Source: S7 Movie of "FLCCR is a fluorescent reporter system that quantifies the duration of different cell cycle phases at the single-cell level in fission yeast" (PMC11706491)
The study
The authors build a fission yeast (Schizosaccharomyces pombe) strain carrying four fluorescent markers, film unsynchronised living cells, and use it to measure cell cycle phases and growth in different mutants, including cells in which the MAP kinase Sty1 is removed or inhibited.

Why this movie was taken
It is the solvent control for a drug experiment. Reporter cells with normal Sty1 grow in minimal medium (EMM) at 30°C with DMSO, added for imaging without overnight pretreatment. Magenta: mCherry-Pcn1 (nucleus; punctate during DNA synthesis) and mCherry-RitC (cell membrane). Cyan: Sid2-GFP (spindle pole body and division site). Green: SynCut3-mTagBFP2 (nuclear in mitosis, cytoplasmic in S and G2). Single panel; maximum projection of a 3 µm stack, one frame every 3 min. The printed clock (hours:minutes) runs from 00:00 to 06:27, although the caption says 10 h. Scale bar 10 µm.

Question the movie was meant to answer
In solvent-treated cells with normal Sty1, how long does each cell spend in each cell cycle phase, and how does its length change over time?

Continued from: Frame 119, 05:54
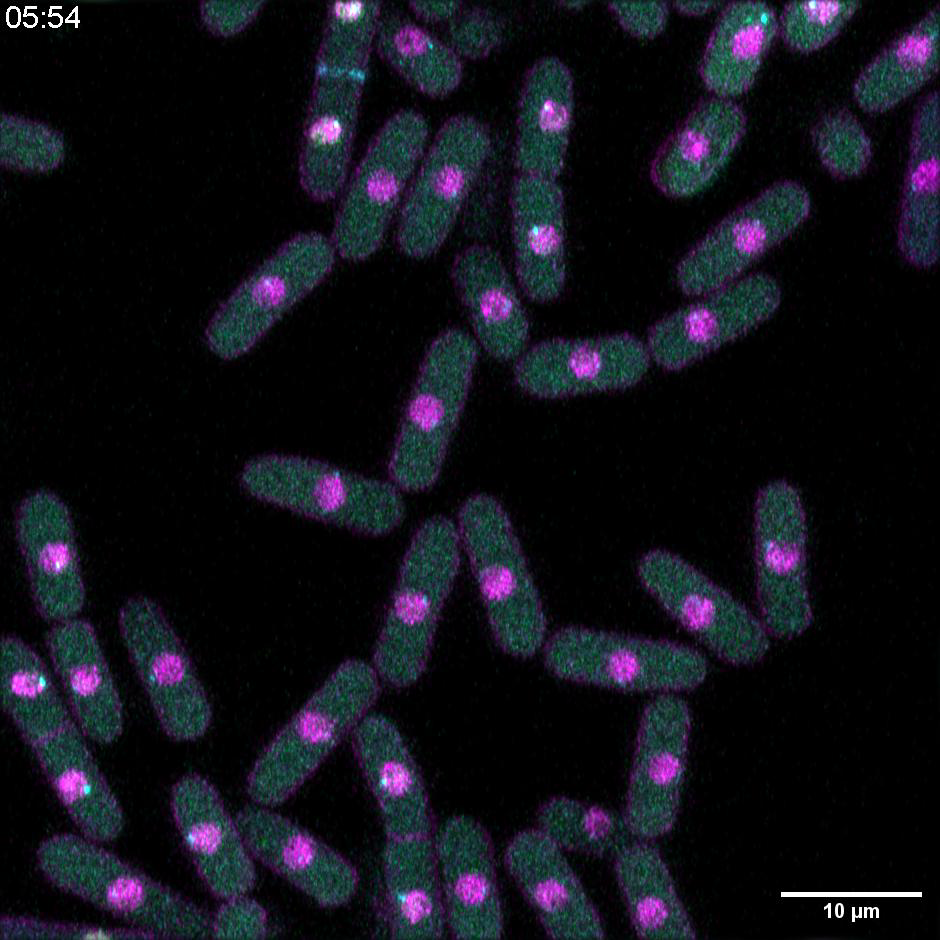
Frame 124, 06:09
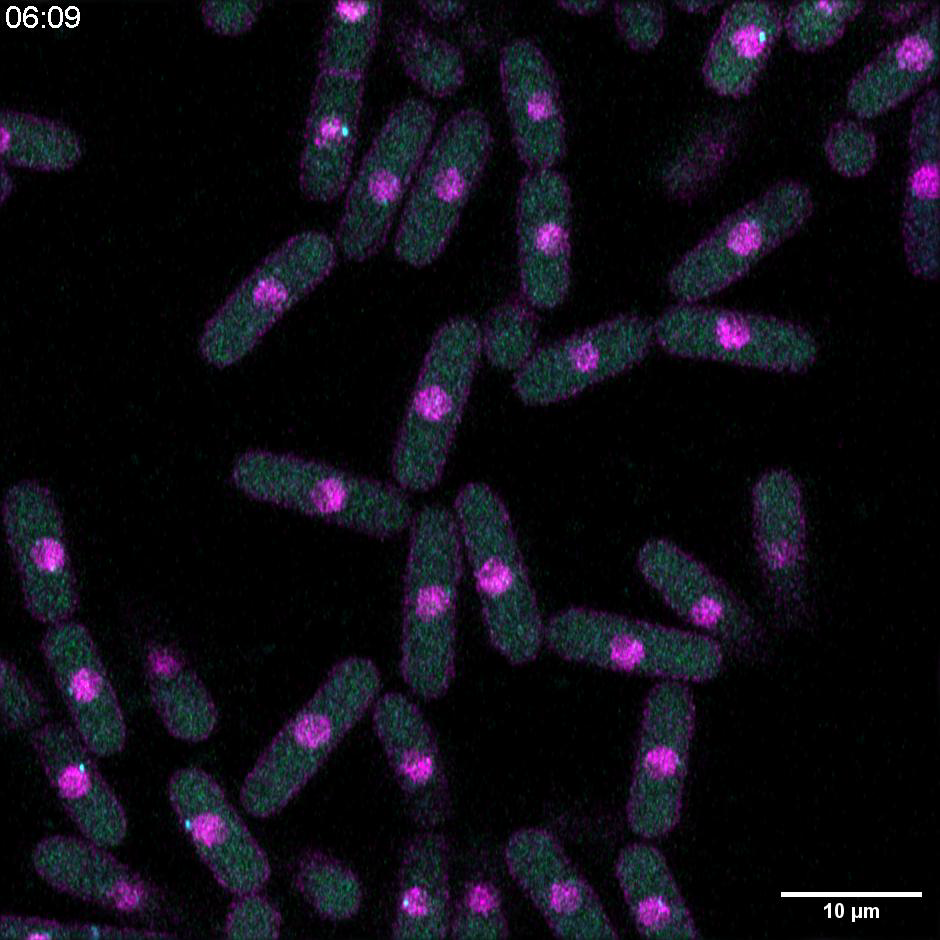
Septation finishes in the cells that divided late, while most others are back in G2 growth and no new SynCut3 import begins in a fully visible cell. The top-edge cell loses division-site Sid2 between 06:00 and 06:06, about 12–15 minutes after recruiting it, leaving membrane across the middle. SynCut3 leaves its nuclei over the same period, as expected once Cdk1 substrates are dephosphorylated, but its halves remain joined. The lower-left cell splits by about 06:03, roughly 12 minutes after losing Sid2, and the lower-edge cell also separates, confirming the bend noted earlier.

The upper vertical cell's daughters lengthen by about 1 µm and their nuclear Pcn1 becomes more even, so replication is probably over. Central G2 cells gain about 0.6–1.3 µm, reaching 12–14 µm, still below most entry lengths seen here.

One diagonal G2 cell swings abruptly by 05:57 while keeping contact with its neighbour, a passive pivot rather than growth. The central short cell becomes a round profile because it tips upright.

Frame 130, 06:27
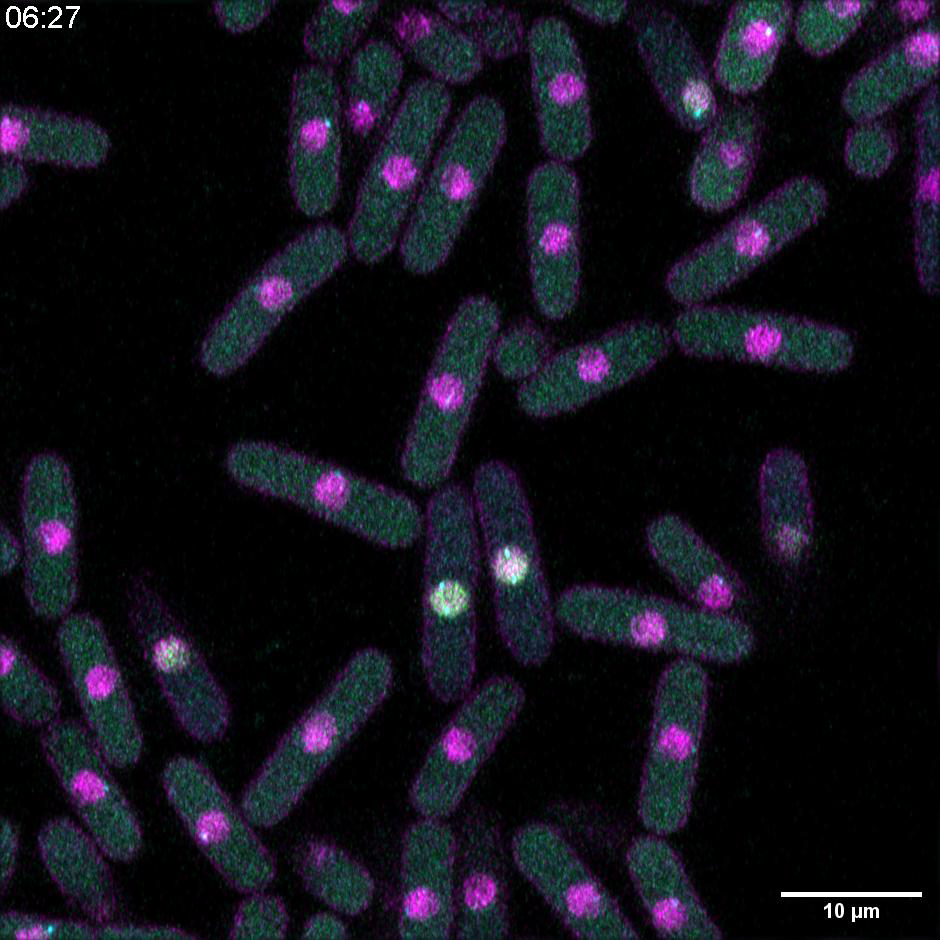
A new group of G2 cells commits to mitosis as the movie ends. The two touching central cells, having lengthened by roughly 1.5 µm to about 15 µm, show the first rise in nuclear SynCut3 around 06:18–06:21. By 06:27 it is strongly nuclear and their cytoplasm depleted, so Cdk1 probably rose in both within minutes of each other. A tilted cell at the top is ahead of them, with import visible by about 06:15 and its cytoplasm dark by 06:21. A tilted cell to their right and a cell at left that has just returned to focus enter with the central pair. No second nucleus is visible in any of them, consistent with spindle assembly before anaphase, so the end of this M phase goes unrecorded.

The diagonal and horizontal neighbours, now about 14.5–15.5 µm long, keep SynCut3 cytoplasmic, so even at the end length predicts entry only roughly.

The top-edge cell splits by about 06:15–06:18, roughly 12 minutes after losing Sid2, and its visible daughter's Pcn1 becomes rounder, suggesting replication is ending. The septation delay therefore stays similar across these DMSO-treated divisions, while time spent in G2 varies more.

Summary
Fission yeast cells grow at their tips through G2, switch on Cdk1, divide the nucleus, septate, and probably replicate DNA before the daughters part. The central cell shows the full order: SynCut3 is strongly nuclear by 00:27, two nuclei stand apart by 00:42, and Sid2 reaches the middle by 00:45 and leaves by 01:06. Pcn1 turns patchy by 00:48 while SynCut3 is still draining from the nuclei, and the halves split by 01:12–01:18. Known biology links these steps: falling Cdk1 activity ends mitosis and releases the septation network.

The joined-end pair separated by about 00:27, entered mitosis around 02:15–02:18 and divided by about 03:03, a cycle of just over 2.5 hours. By 03:33 nearly every visible cell was growing in G2. Further mitoses ran from about 03:45 to 05:50, and another group imported SynCut3 from about 06:15, unfinished at 06:27. G2 cells lengthened, whereas septating cells barely did, probably because growth machinery moved to the septum.

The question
Partly. SynCut3 import to nuclear separation usually takes 12–20 minutes, and SynCut3 drains from the nuclei gradually over the next 20–30 minutes, so M as this reporter shows it lasts roughly 35–45 minutes (00:24–01:06). Sid2 stays at the division site for about 12–15 minutes, and splitting follows about 10–15 minutes later. Pcn1 is patchy from about 6 to 30–35 minutes after nuclear separation, suggesting S lasts about 25–30 minutes and overlaps both mitotic exit and septation; its end is indistinct and G1 is not resolved. G2 takes most of the remainder, roughly 95–165 minutes in cells followed throughout (for example 03:03–04:42 in the horizontal cell), and one nuclear separation to the next takes about 2.5–3.5 hours. Cells are mostly born at about 8.5–10 µm, grow about 3 µm per hour, and mostly enter mitosis at 13–17 µm. Tilting and cells leaving view limit complete tracks, and Sty1's effect needs the inhibited cells.

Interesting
Length predicts mitotic entry loosely. At 04:00 one sister had divided its nucleus while the other, about 16 µm long, was only starting SynCut3 import; at 04:33 cells near 17 and 15 µm entered together. Surface area, which other work supports as the sensed size (PMC3956294), inherited Cdk1 regulators, or noise in cyclin level (PMC6488275) could explain this. I am fairly confident; segmenting cells in 3D and tracking lineages with Cdc25 and Cdr2 reporters would test it.

G2 absorbs differences that M does not. In 25 of 26 tracked divisions the nucleus stretches 9–12 minutes after strong SynCut3 import; the other, an upper-right cell, takes 15. Cycles instead vary: both daughters of the central cell, which divided at only 14 µm, needed about 200–210 minutes between nuclear separations, whereas five tracked daughters of cells dividing at 16–17.5 µm needed about 147–165. Small-born cells may grow longer before Cdk1 fires, which would restore size. The lineages are few, so my confidence is moderate; measuring more, with and without Sty1 inhibition, would test it.

Nuclei move back and forth during septation. In the horizontal cell they moved from 8 to 6 µm apart by 05:15 and back to 8 µm by 05:24, with the spindle poles briefly facing the septum. Microtubules grown from the contractile ring after anaphase have been proposed to push nuclei into place (PMC10047812). The movement is clear, the cause a guess; imaging tubulin and briefly depolymerising microtubules would test it.

